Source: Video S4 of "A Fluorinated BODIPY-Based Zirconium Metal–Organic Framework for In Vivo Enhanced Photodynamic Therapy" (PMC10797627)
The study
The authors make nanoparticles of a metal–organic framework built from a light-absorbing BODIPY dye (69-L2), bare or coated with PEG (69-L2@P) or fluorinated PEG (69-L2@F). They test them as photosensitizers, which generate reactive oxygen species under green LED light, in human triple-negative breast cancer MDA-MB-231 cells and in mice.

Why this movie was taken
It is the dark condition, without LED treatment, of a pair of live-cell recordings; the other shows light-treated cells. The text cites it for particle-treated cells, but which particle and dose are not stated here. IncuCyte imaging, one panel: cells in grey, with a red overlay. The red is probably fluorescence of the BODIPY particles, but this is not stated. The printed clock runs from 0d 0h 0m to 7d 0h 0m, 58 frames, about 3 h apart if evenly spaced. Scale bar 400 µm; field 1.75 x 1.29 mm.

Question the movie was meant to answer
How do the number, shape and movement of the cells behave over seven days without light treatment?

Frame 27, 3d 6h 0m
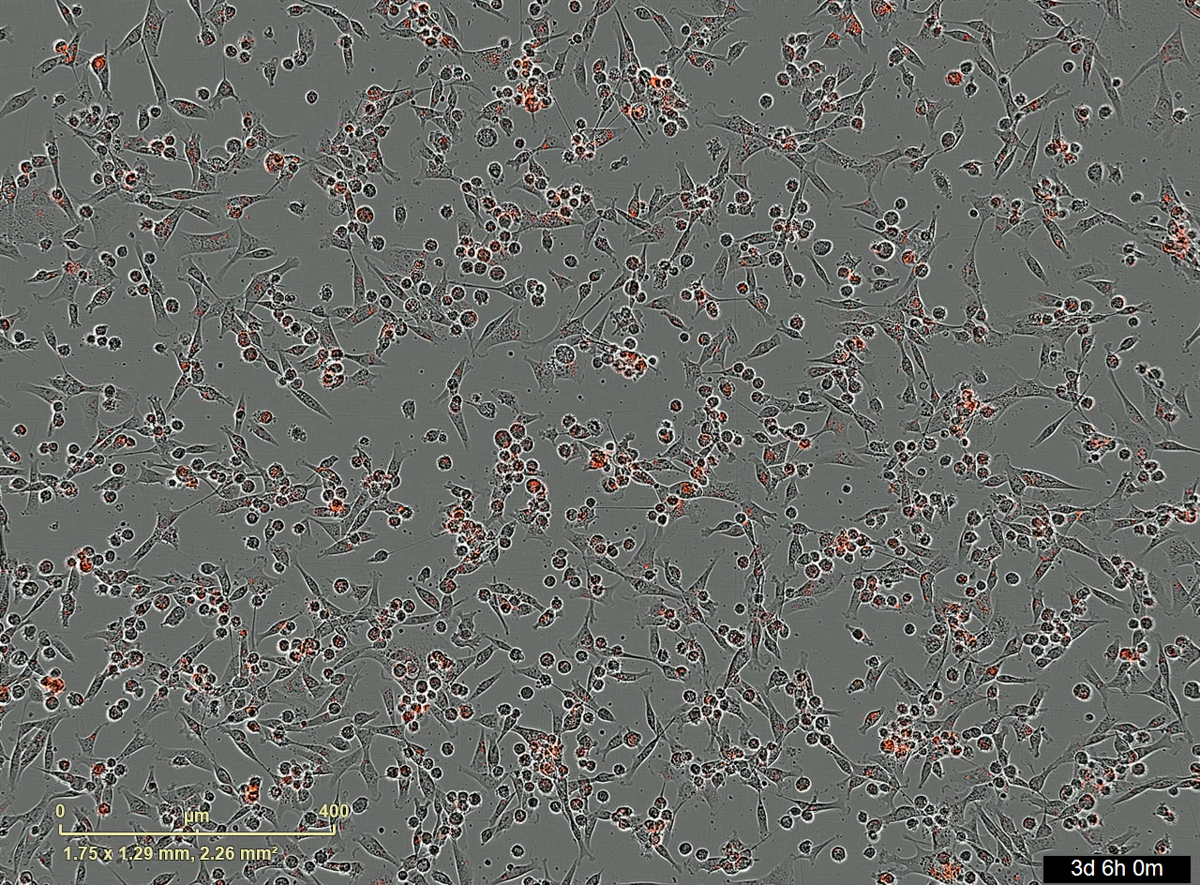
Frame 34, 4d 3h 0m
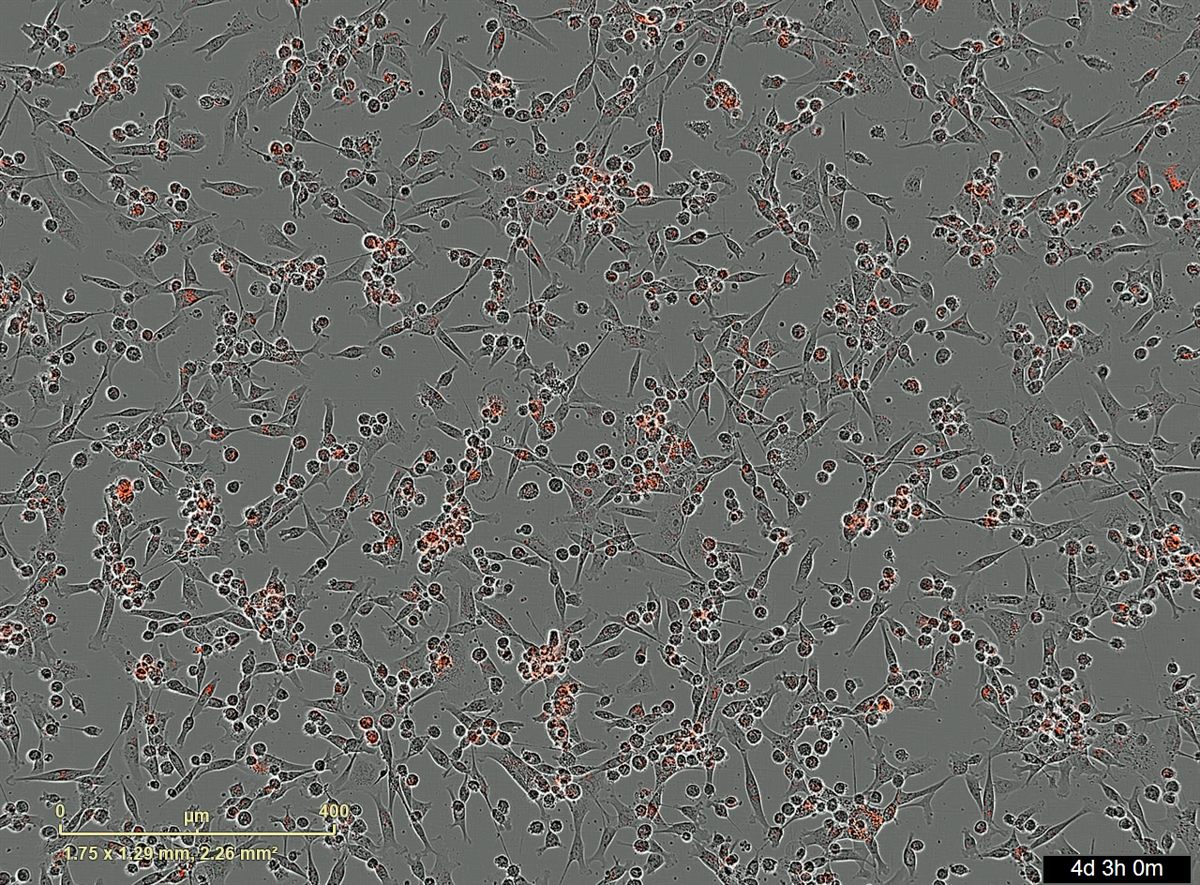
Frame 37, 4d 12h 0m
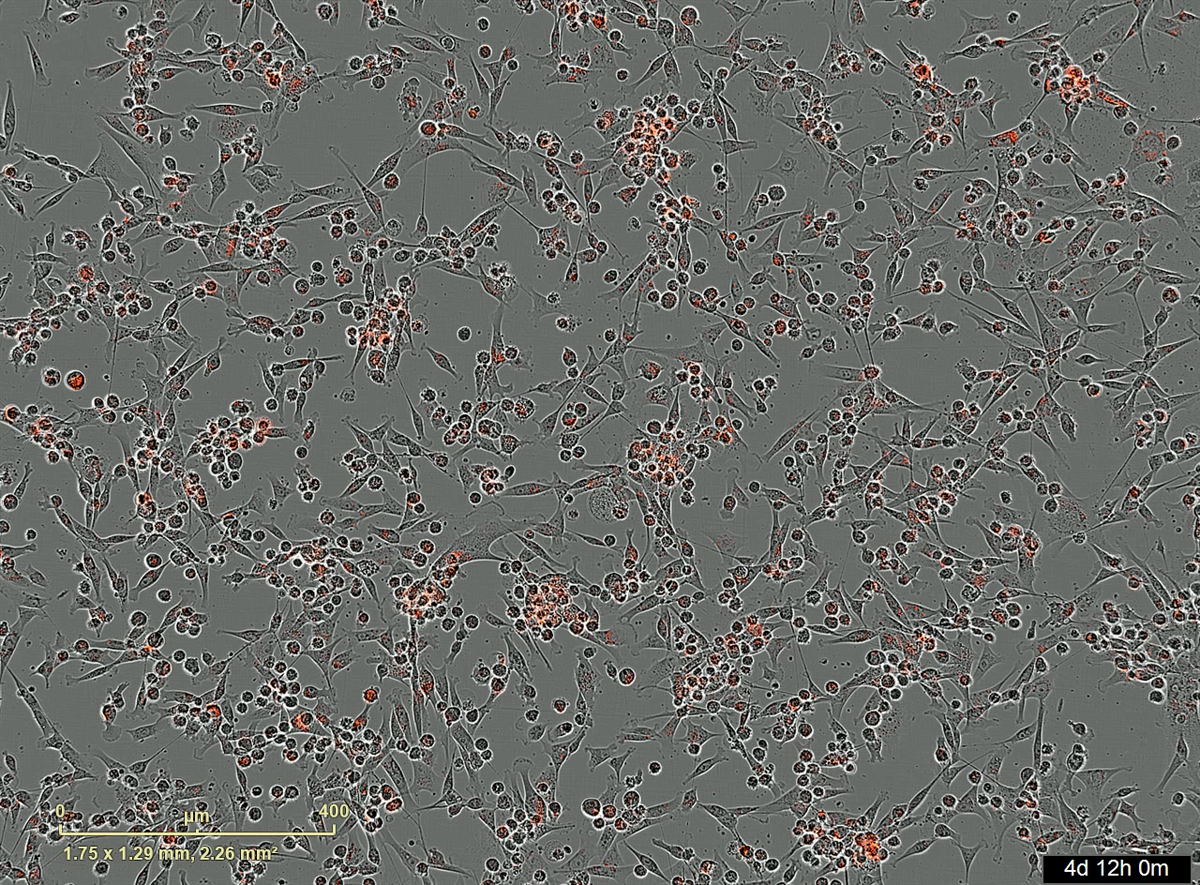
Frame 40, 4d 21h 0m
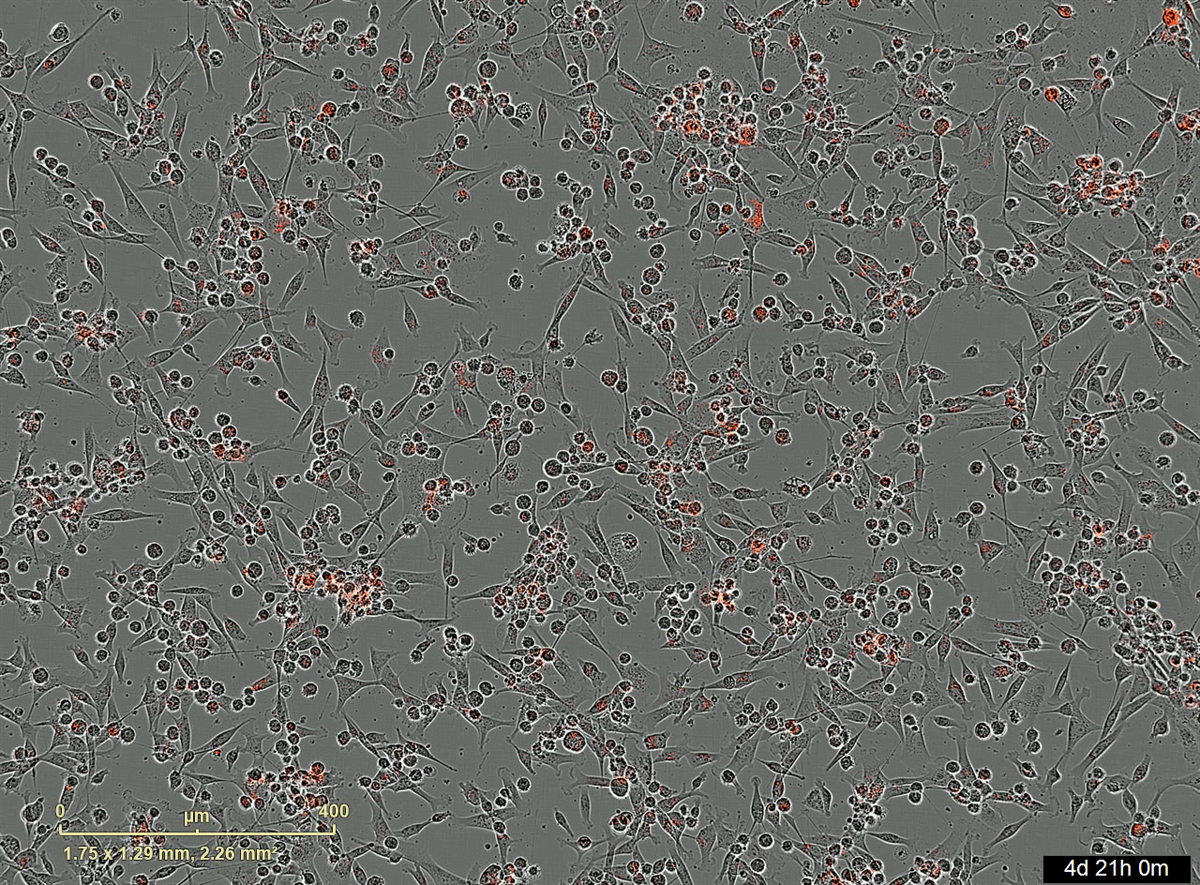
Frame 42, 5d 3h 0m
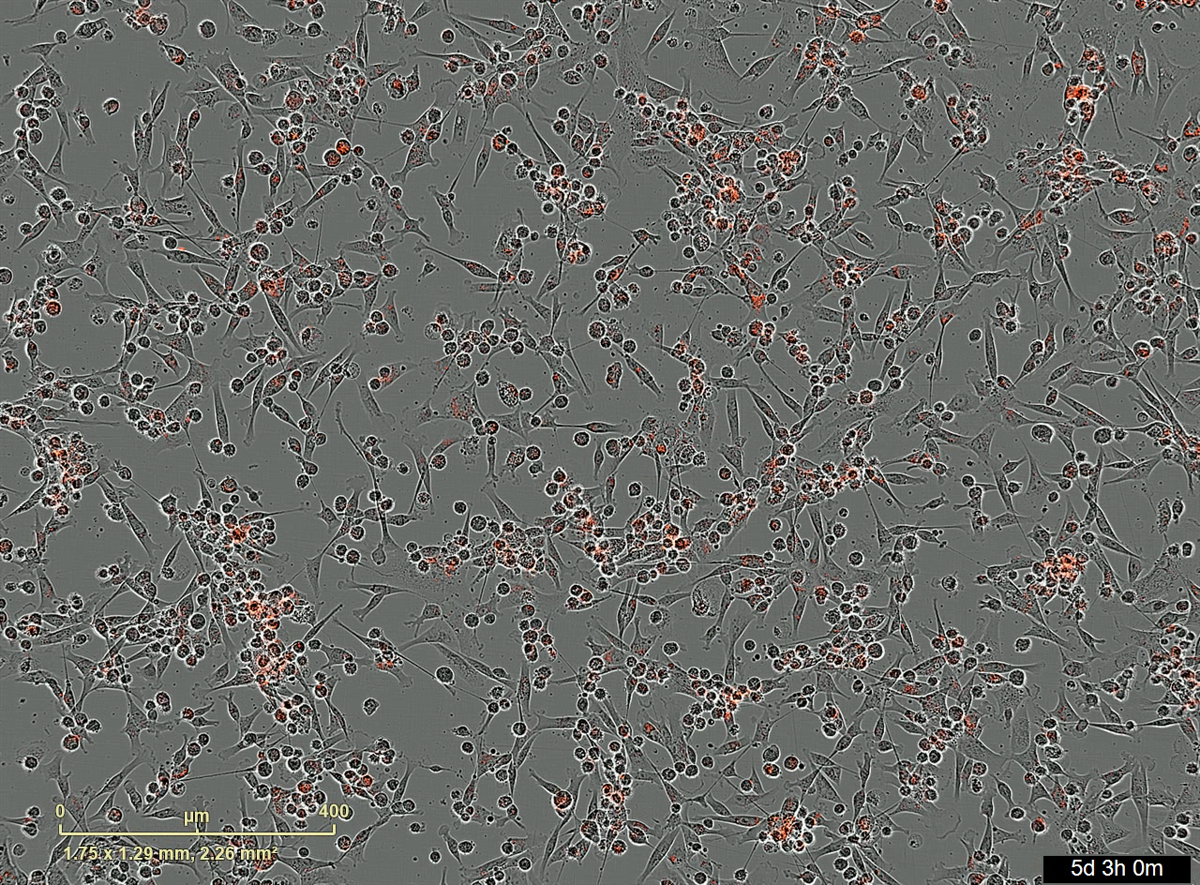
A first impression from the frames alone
Round cells accumulate and sort into mounds around strongly marked cores, while spindle cells stay dispersed between them. Seen: round cells become more common up to about 4d 12h and, from about day 3, collect in rosettes and mounds, often with the brightest signal at the core; spindle and flat cells remain spread nearby. Known: mitotic rounding occupies too small a share of the cycle to supply this many round cells, and MDA-MB-231 cells make weak cell-cell contacts. Inference: this may be sorting of a weakly attached state from an adherent one, with surface-bound particles or loaded cells acting as sticky nuclei. Stacking could make cores look brighter without higher load per cell, and untreated long-term cultures may do the same.

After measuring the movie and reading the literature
Round cancer cells pile into mounds in darkness
In one film of unlit particle-treated breast cancer cells, round cells about doubled in number and piled into mounds from about day 3; they sit beside each other only slightly more than chance, and the bright mound centres are largely where labelled cells overlap.

What cannot be tested comes first: there is no particle-free film, no dark replicate, no z-stack and no per-cell viability. Everything below is one field of one movie, and says what happens, not why.

MDA-MB-231 cells were kept dark with particles for a week. Round cells rise from 372 of 1195 detections to 840 of 1803 near day 5, then 660 of 1539. From about day 3 they lie in mounds: 228 of 816 round cells are in groups of ten or more at frame 33, against 15 of 372 at the start. Mounds can be followed by eye as they shift and change shape.

Do round cells sort from spindle cells? Slightly. Shuffling the round label over the same positions still puts 121 of 816 in large groups, so about half of the mounding is general crowding. The observed grouping beats the shuffle in 14 of 18 later frames and the excess grows; at the strictest setting it is only 9 of 18. The like-with-like preference is present in 29 of 29 frames, is about 1.2 from the first frame, and rises only at the loose setting. Spindle cells lie under and within mounds.

The red cores are real in projection: crowded round cells carry up to twice the red of isolated ones, beyond lateral bleed. In cells that do not overlap another, most of that gradient disappears, although the most crowded 110 remain slightly redder (4.66 against 3.34, p 0.04). Stacking is the likely reason, an inference. Early bright objects gather no significant excess of round neighbours, so sticky nuclei are unsupported, without excluding later ones.

A dead-cell dye was in the medium, so red is not only particles. By eye it is cytoplasmic speckle in intact cells, like the particle spots in Fig. 3. Light-treated cells after collapse form 0 large groups in three frames, but 30 of 475 round cells were in groups of ten just before it; that movie is not a control for particles.

The paper says dark treated cells behave like untreated ones and shows no mounds in Figs 3, S38 or S39. Nearest in print are round viable clumps beside spindle cells of this line in simulated microgravity; rounding of viable cells under metabolic stress is also known, and particles reduce spreading elsewhere. What is left is this setting. My reading is loose piling with weak mutual preference; whether the particles matter needs a week-long film without them.

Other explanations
1. Selective cohesion or sorting of a weakly attached state (about 25%). For: preference in 29 of 29 frames; growing grouping excess. Against: small, present at frame 1, no trend at two of three settings; spindle cells lie within and under mounds.

2. Particles or loaded cells as sticky nuclei (about 10%). For: red excess beyond lateral bleed; residual rise in non-overlapping cells. Against: no enrichment round early bright objects in 5 of 5 frames. Later founding not tested.

3. Dying cells clumping, red being dead-cell dye (about 10% as main cause). For: 250 nM Cytotox Dye was in the medium; Fig. S38a dark particle wells rise to about 4-6 with control near 0. Against: red looks like cytoplasmic speckle in intact cells by eye, and BODIPY-MOF gives spots in cells at 24 h; dead-looking light-treated cells have 0 groups of 10+ at frames 13, 30 and 57. The two red sources cannot be separated here, and gaps in attachment after death differ.

4. Ageing medium or density as cause of rounding, with or without particles: open, compatible with the favoured account. For: detections plateau by about day 3; viable rounding under metabolic stress is in print. Against: 372 of 1195 are already round at frame 1.

5. Mitotic rounding: unlikely as main source, 840 of 1803 detections round (established knowledge for duration).

6. Display or splicing: last frame nearly repeats frame 57. Red display scaling and early haze limit red comparisons over time, not within a frame.

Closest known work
Nearest: PMC4151603 (opened). MDA-MB-231 in simulated microgravity split into flat spindle adherent cells and rounded cells in clumps, mostly viable and re-adhering. Same: line, round clumps beside spindle cells. Differs: microgravity, floating clumps, no particles; static controls grew as a monolayer. Left as new: the same mixture, with attached mounds, at normal gravity over a week with a BODIPY-MOF in the dark, in one movie and without a particle-free comparison.

PMC5431940 (opened): metformin plus 2-deoxyglucose rounds and detaches MDA-MB-231, about 95% of floating cells viable. No mound growth in the passages read.

PMC4707518 (opened): low-adherent subpopulations separated by trypsin; no spatial sorting in the passages read.

PMC7672867 (opened): silica-coated magnetic nanoparticles reduce spreading at 0.1 ug/uL and round HEK293 at 1 ug/uL. PMC7764502 (opened): particles make A549 small and round. Other cells and particles.

PMC8278480 (not opened, abstract only): two phenotypes on a random positioning machine.

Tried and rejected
Two scripts failed and were rewritten. Lateral bleed as the sole cause of red cores: rejected, predicts too little. Early bright objects as nuclei: no significant enrichment. My earlier statement that sorting shows no trend is narrowed: true at two of three detector settings, not at the loose one. My earlier statement that the light movie lacks groups is narrowed: 30 of 475 at frame 9, before collapse. Single-cell tracking not attempted at 3 h spacing.

